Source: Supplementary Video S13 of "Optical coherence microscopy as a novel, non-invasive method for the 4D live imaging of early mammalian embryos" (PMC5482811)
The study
The authors image living, unlabelled mouse and pig oocytes and embryos with optical coherence microscopy (OCM), which builds 3D images from back-scattered infrared light. Repeated scans are averaged to reduce speckle noise, and custom software segments and tracks structures.

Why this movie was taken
It tests the tracking on a mouse (F1 C57BL/6 x CBA) zygote treated with nocodazole (5 µg/ml, 1 h before and during filming), which depolymerises microtubules; untreated zygotes are the comparison. No fluorescent marker is used; colours are added by software. One 3D view: the translucent orange surface is presumably the segmented cell body; blue and pink objects are presumably the two pronuclei (which is male or female is not stated), and the lines their trajectories. Walls labelled XZ (red), YZ (yellow) and XY (green) show OCM views with the segmentation overlaid. Such zygotes were filmed for 2.5 h, one 3D dataset every 30 s. No clock or scale bar is visible in the frames seen.

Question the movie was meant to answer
How do the position and size of each pronucleus behave over time in a zygote treated with nocodazole?

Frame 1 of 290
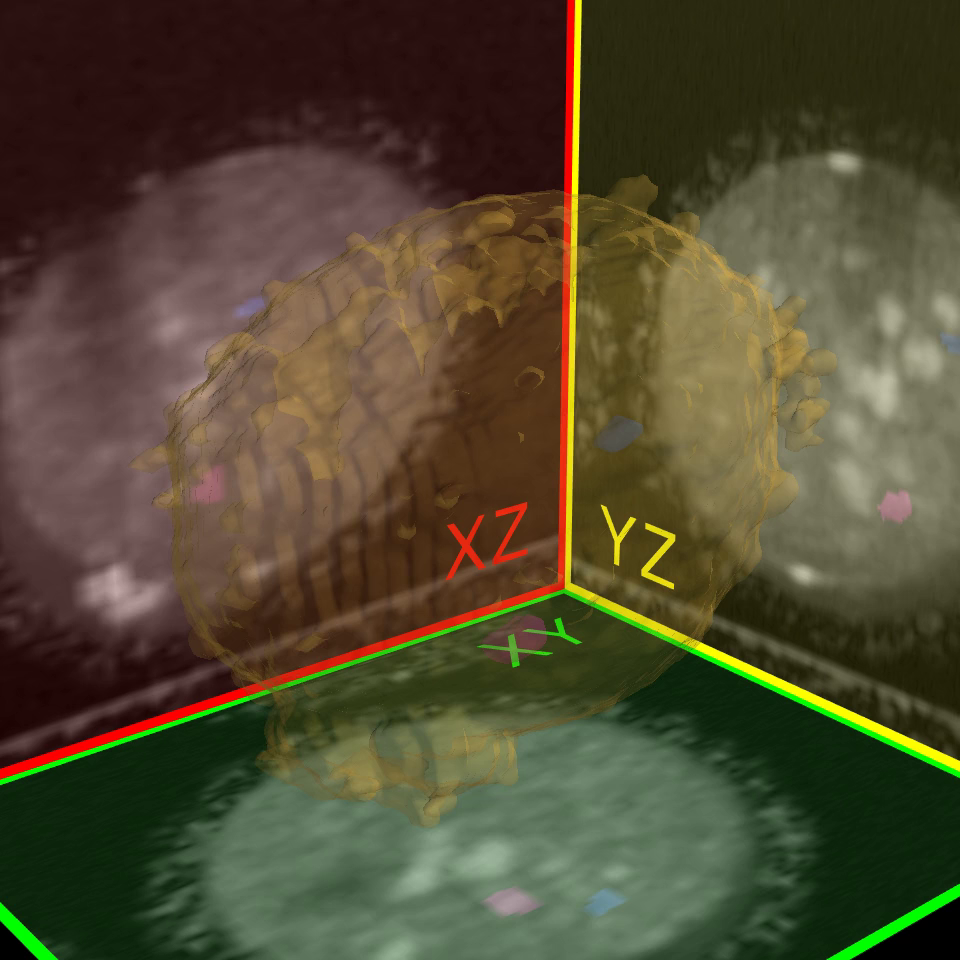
The system is a one-cell mouse embryo whose two parental genomes are still packed in separate pronuclei. Normally each pronucleus forms near the cortex, swells as it imports protein and adds membrane, and travels inward to meet its partner. Mouse zygotes lack sperm-derived centrosomes. In other work, local actin drives the male's fast early departure from the cortex, and a dynein-dependent microtubule network then carries both pronuclei slowly inward (PMC7864974); actin/myosin-Vb flows have also been credited with coarse centring (PMC4725770). Nocodazole removes the microtubule part, so the movie asks what movement and growth remain.

Here the pronuclei are separate and small, the segmented outlines spanning roughly a tenth of the cell's width, which suggests they are young. They look fairly close in the XY view, but the side views show a large gap in height, about 30 µm: the lower one lies nearer the dish, and the upper one sits roughly a third of the way down from the cell's top and close to one side. No trajectories have been drawn yet, and parental identity cannot be read from this frame.

The cytoplasm is uneven, with strongly scattering clumps, probably organelle-rich material, concentrated in its interior. The bulge at the cell's lower side may be a polar body, though the knobs on the segmented surface are probably scatter from around the cell. Microtubule loss is inferred from the treatment, since the microtubules themselves are not visible.

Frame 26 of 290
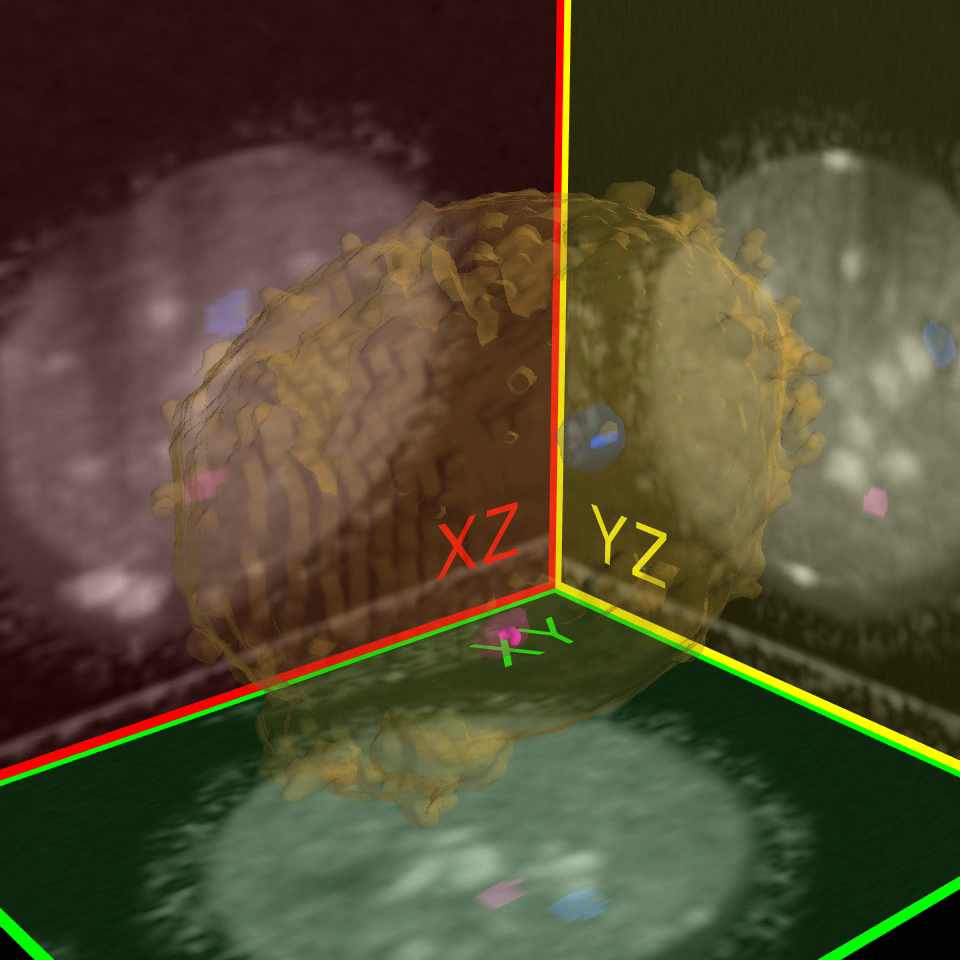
The two pronuclei are staying nearly in place while the upper one becomes easier to see. Its outline jumps from a small sliver to a rounder body in the first eight frames or so (about 4 min if each frame is one dataset), then fluctuates. Sections through its centre in the companion recording of this zygote change more gradually: a thin, faint dark slit becomes a compact dark spot about 5 µm across by frame 26. The lower pronucleus shows no clear increase. Pronuclei grow by importing protein through nuclear pores and adding envelope membrane, which is probably continuing here, whereas the abrupt early jump is probably the segmentation catching up with a body that scatters only slightly less than its surroundings.

The newly drawn trajectories form compact knots, only a few percent of the cell's width, rather than converging paths. The upper pronucleus shifts sideways by about 2–3 µm and the lower by about 1 µm, and they remain about 35 µm apart, so there is no approach. This fits loss of microtubule-directed transport, with actin-driven cytoplasmic agitation and tracking noise as possible sources of the jitter. The interval is short, however, and untreated pronuclei can also pause.

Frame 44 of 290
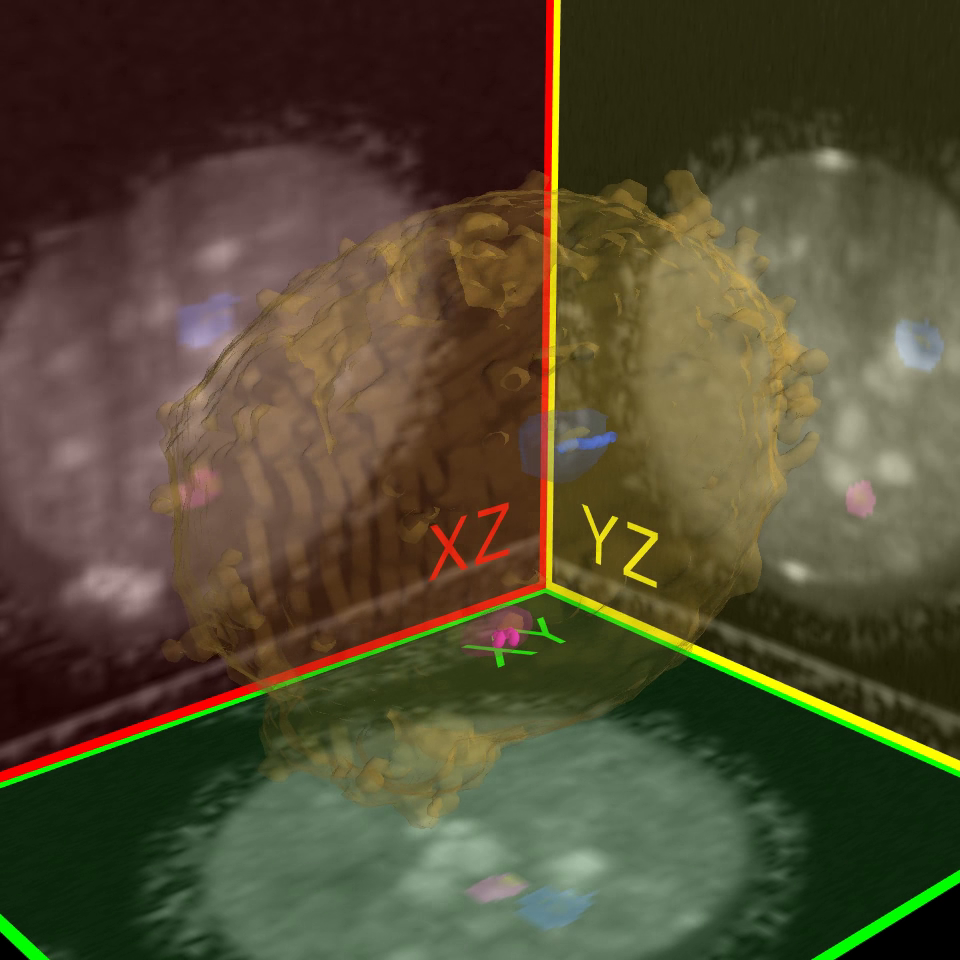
The upper pronucleus has begun to drift inward and enlarge, while the lower one mostly keeps jittering. The upper pronucleus's track now stretches from its earlier knot into a short, fairly straight path of roughly 4 µm, about 5% of the cell's width, and brings it from about 31 to 27.5 µm from the cell's centre. Its sideways gap to the lower pronucleus narrows from about 14 to 11 µm, but the height gap stays at about 32 µm, so the two remain well apart.

Some translocation therefore persists in nocodazole, which weakens my earlier picture of jitter alone for this pronucleus. Actin-driven cytoplasmic flow or pushing could supply the force, as could a few surviving microtubules; neither is visible. The displacement is mostly real, because the dark nucleoplasm itself moves, and not only the segmented outline.

The upper pronucleus's dark body widens from about 5.5 to 8 µm and deepens in contrast, and the lower one's from about 3.5 to 5 µm. Continued nuclear import would do this in both, although bodies this small are near the limit at which blur makes size reliable.

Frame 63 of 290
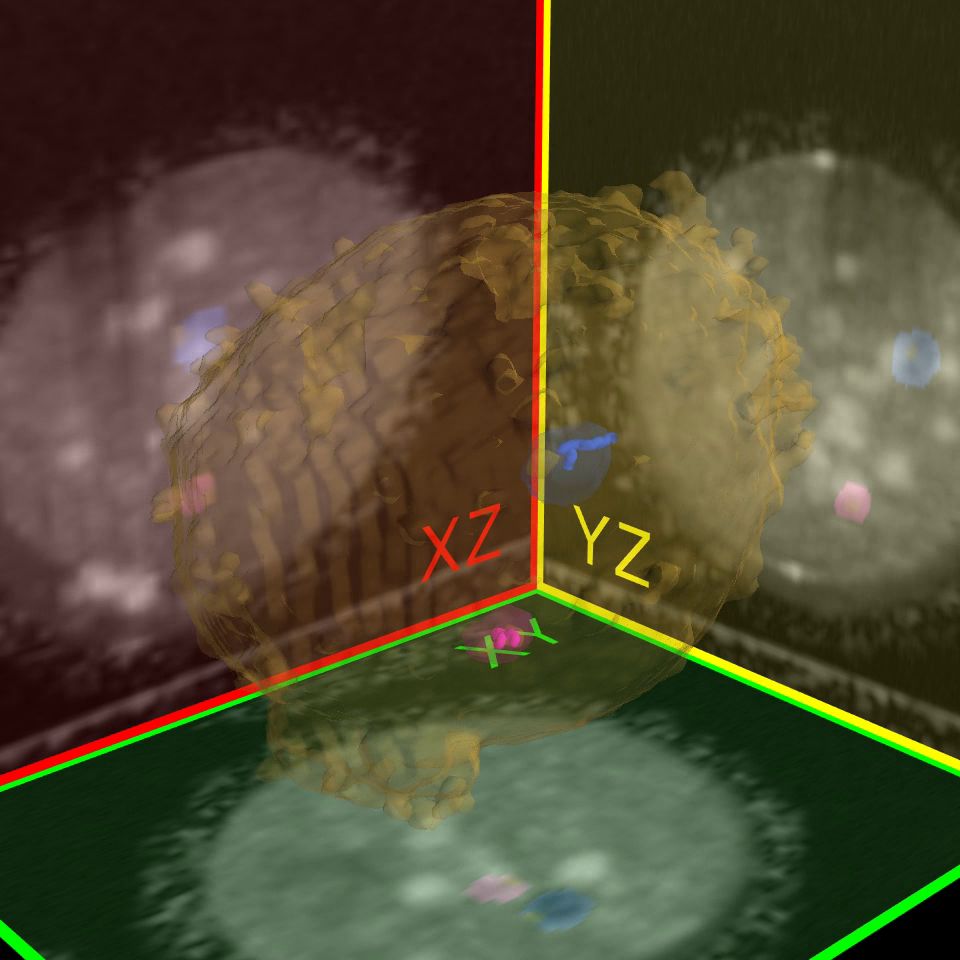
The upper pronucleus changes direction: its inward sideways drift stalls, then it turns downward toward the level of its partner. Its track gains a short bent branch, mostly late in the interval, as it sinks by about 3 µm, or 4% of the cell's height. The height gap narrows by roughly a tenth, while the sideways gap no longer closes, so the pronuclei remain well apart.

This change of course fits weak pushing or local cytoplasmic flow, probably actin-driven, better than steady microtubule-based hauling along one line, although neither is visible. The dark nucleoplasm moves with the outline, so the displacement is not just a redrawn edge.

Both pronuclei keep enlarging slowly, the upper from about 8 to 9 µm and the lower from about 5 to 6 µm, while the lower one's trajectory remains a compact knot. Growth thus appears possible without much travel, as expected if nuclear import and envelope expansion continue in nocodazole. Scattering clumps also rearrange, suggesting the cytoplasm is still active, unless the section plane has shifted.

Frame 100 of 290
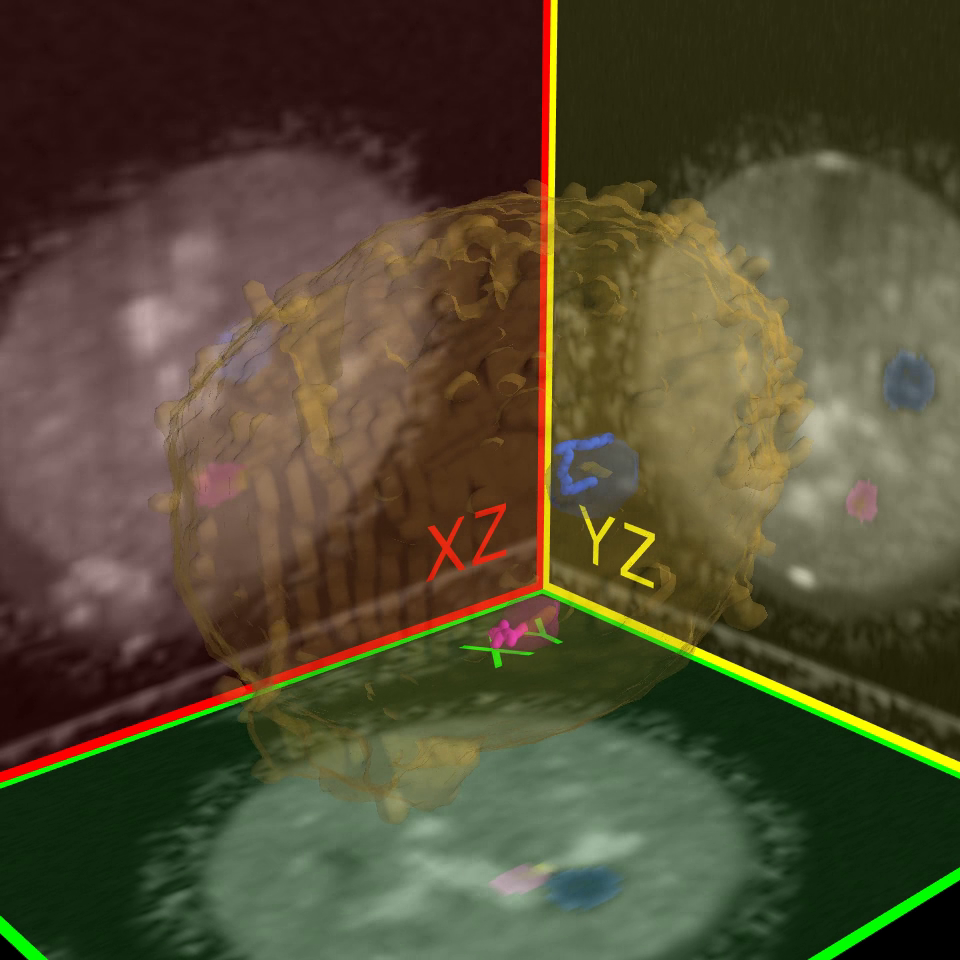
The upper pronucleus continues its slow descent, then doubles back sideways. It sinks by about 4 µm until about frame 81, which brings it nearer the cell's middle level. Its level then holds, and its track adds a return arm of about 7 µm that undoes its earlier shift along that axis, now at a lower level. The height gap to its partner closes by roughly a sixth, to about 25 µm centre to centre, still almost a third of the cell's height. The sideways turn argues against a sustained pull toward the partner and favours local, probably actin-driven, cytoplasmic forces. Net centring continues all the same: the pronucleus is now about 24 µm from the cell's centre, against 27 µm at frame 63. The scattering clumps also regroup into strands, though a shifting section plane could contribute.

The upper pronucleus enlarges to about 11 µm and its interior becomes darker, as expected of weakly scattering nucleoplasm; this supports genuine swelling, or a better-centred section. The lower pronucleus enlarges late, to about 7 µm, and slides about 3 µm in the same direction over the last ten frames, so the sideways gap changes little. Its dark body moves too, so this shift is not only segmentation.

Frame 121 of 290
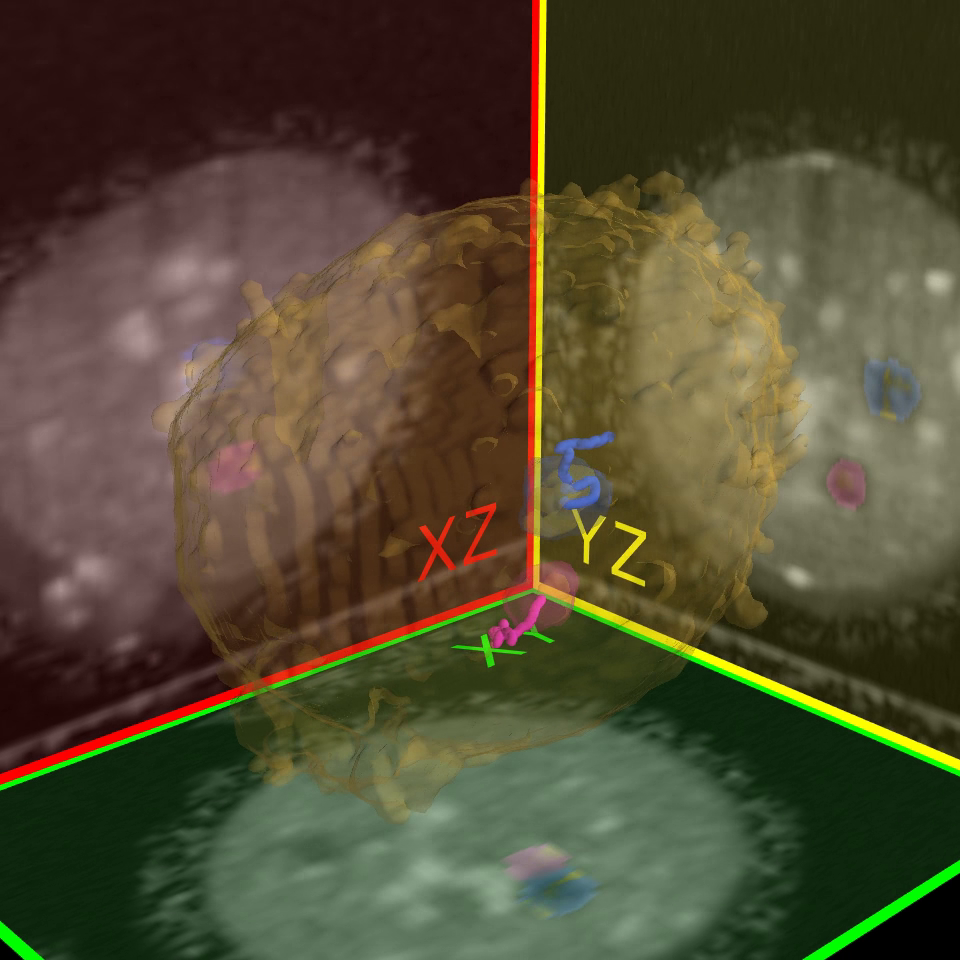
The lower pronucleus has left its confined jitter and begun to travel. Its knot extends into a nearly straight path that is mostly sideways, about 5 µm across the cell, with a rise of only about 2 µm. The upper pronucleus meanwhile moves sideways the opposite way, so the two pass each other along that axis, and it sinks by almost 3 µm, mainly in the first half of the interval. Seen from above, their outlines now nearly touch, and the height gap falls from about 25 to 20 µm, a quarter of the cell's height, so they are closer than before but have not met.

My earlier view that there is no directed approach now applies less well, since both pronuclei contribute to this one. However, it is the small vertical components that close the gap, while the larger sideways motions bring little approach. Actin-driven flow or pushing could carry them, and residual microtubules remain possible; a few minutes of convergence cannot distinguish a pull between partners from coincident drift.

The lower pronucleus also enlarges clearly, from about 7 to 9 µm across, consistent with continued nuclear import. The upper one gains only slightly.

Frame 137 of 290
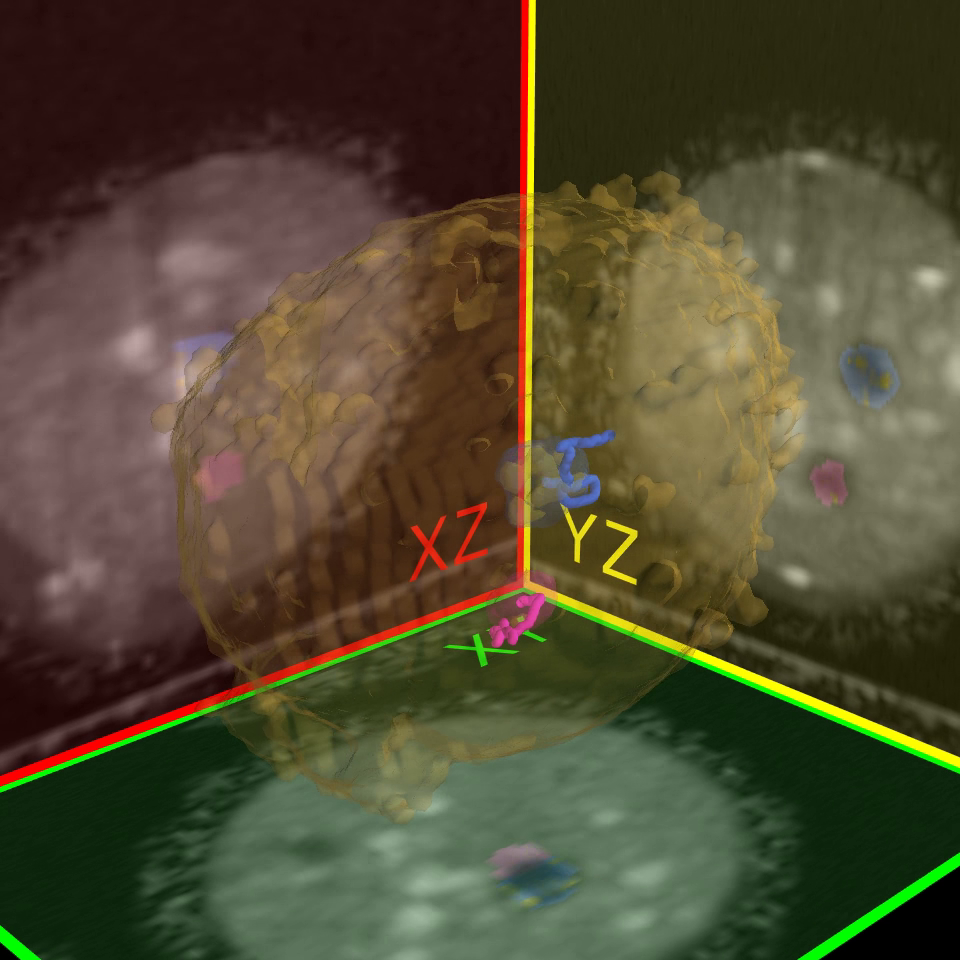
The convergence reported at frame 121 has stalled: the pronuclei now drift slowly the same way instead of closing on each other. Each shifts by about 3 µm along the same axis, toward the cell's middle, while the cell edge barely moves, so the upper one comes to about 17 µm from the cell's centre. The lower pronucleus stops rising and its track hooks back on itself; the upper one moves up by about 2 µm, so the height gap reopens by roughly a tenth, to about 23 µm. They still nearly touch or overlap seen from above, but have not met.

Shared drift is what cytoplasm carrying both bodies would produce, probably stirred by actin, and it makes a pull between partners less likely. A small rotation of the cell contents could look similar.

The upper pronucleus becomes slightly larger and rounder, about 12 µm across, consistent with continued nuclear import; the lower one shows no clear growth. From about frame 132, several bright foci appear inside the upper pronucleus. They are present in sections through its centre, so they are not merely gaps in the segmentation. They could be the surfaces of several small nucleolus precursor bodies, which form in young pronuclei in other work (PMC6101414), or speckle.

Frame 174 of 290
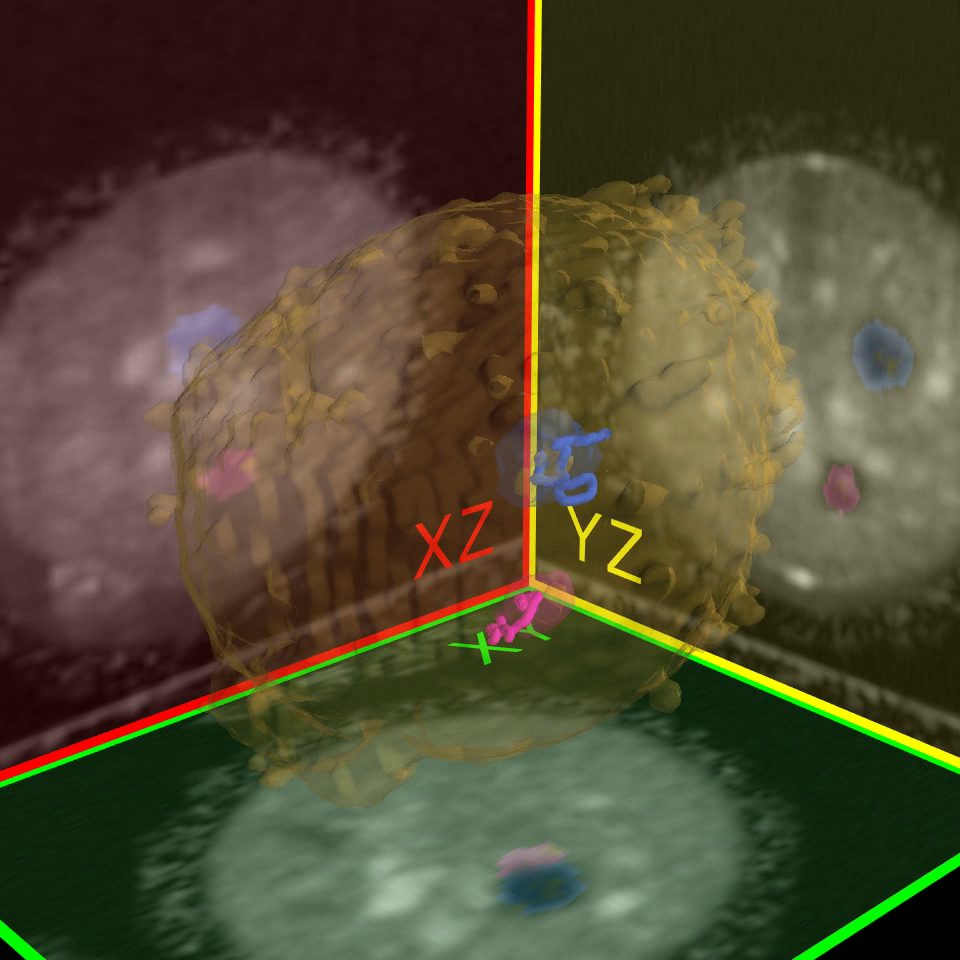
The upper pronucleus moves away from its partner, undoing part of its earlier descent. It climbs by about 3.5 µm, slowly at first, fastest between about frames 149 and 160, then stays near the new level; since frame 121 it has regained over half of the height it lost. Its upper and lower edges both rise in the side views, so the outline growing on one side cannot explain the shift. The lower pronucleus keeps its height, so the gap reopens to about 27 µm, a third of the cell's height, even though they still overlap seen from above. After about frame 160 both also slide back sideways by roughly 2 µm, reversing much of the shared drift I noted at frame 137. The brief approach at frame 121 therefore looks more like coincident drift than capture of one pronucleus by the other. Local, probably actin-driven, cytoplasmic forces remain a plausible cause, and the scattering clumps keep rearranging.

The upper pronucleus also enlarges, from about 12 to 14 µm, consistent with continued nuclear import; the lower one gains under 1 µm. The several foci inside the upper pronucleus give way by about frame 160 to a single pair, one near its top and one near its bottom. Small nucleolus precursor bodies fusing into one larger body that reflects from both faces would look like this, but so would changing reflections from the envelope.

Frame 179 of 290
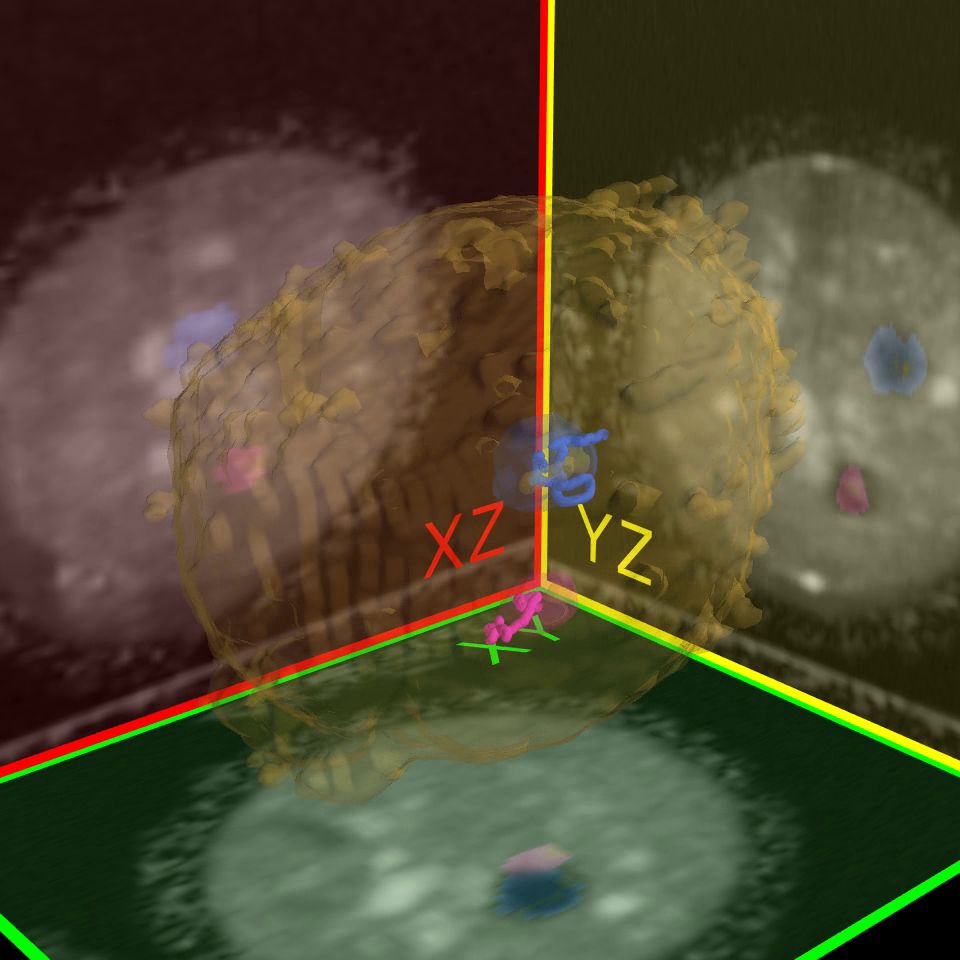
Both pronuclei are essentially holding position, as expected over so short an interval (about 2.5 min if each frame is one dataset) if nothing is pulling steadily on them. Each moves by only about 1 µm, in the same sideways direction, and the height gap stays at about 27 µm, a third of the cell's height. Most of the larger shift seen in the side views is shared with the cytoplasmic clumps, so it reflects the turning viewpoint. Seen from above, the pronuclei overlap slightly less, but this is close to the flicker of their outlines and is not clear separation.

Neither pronucleus clearly grows; slow nuclear import would be hard to detect over this time. A pale patch stands out inside the upper pronucleus. Sections through its centre show a compact bright focus just beneath its upper edge, which has been there since about frame 160. A scattering nucleolus precursor body left out of the segmentation could produce it, so "segmentation gap" and "nucleolus precursor" need not be alternatives, but a reflection from the envelope is also possible.

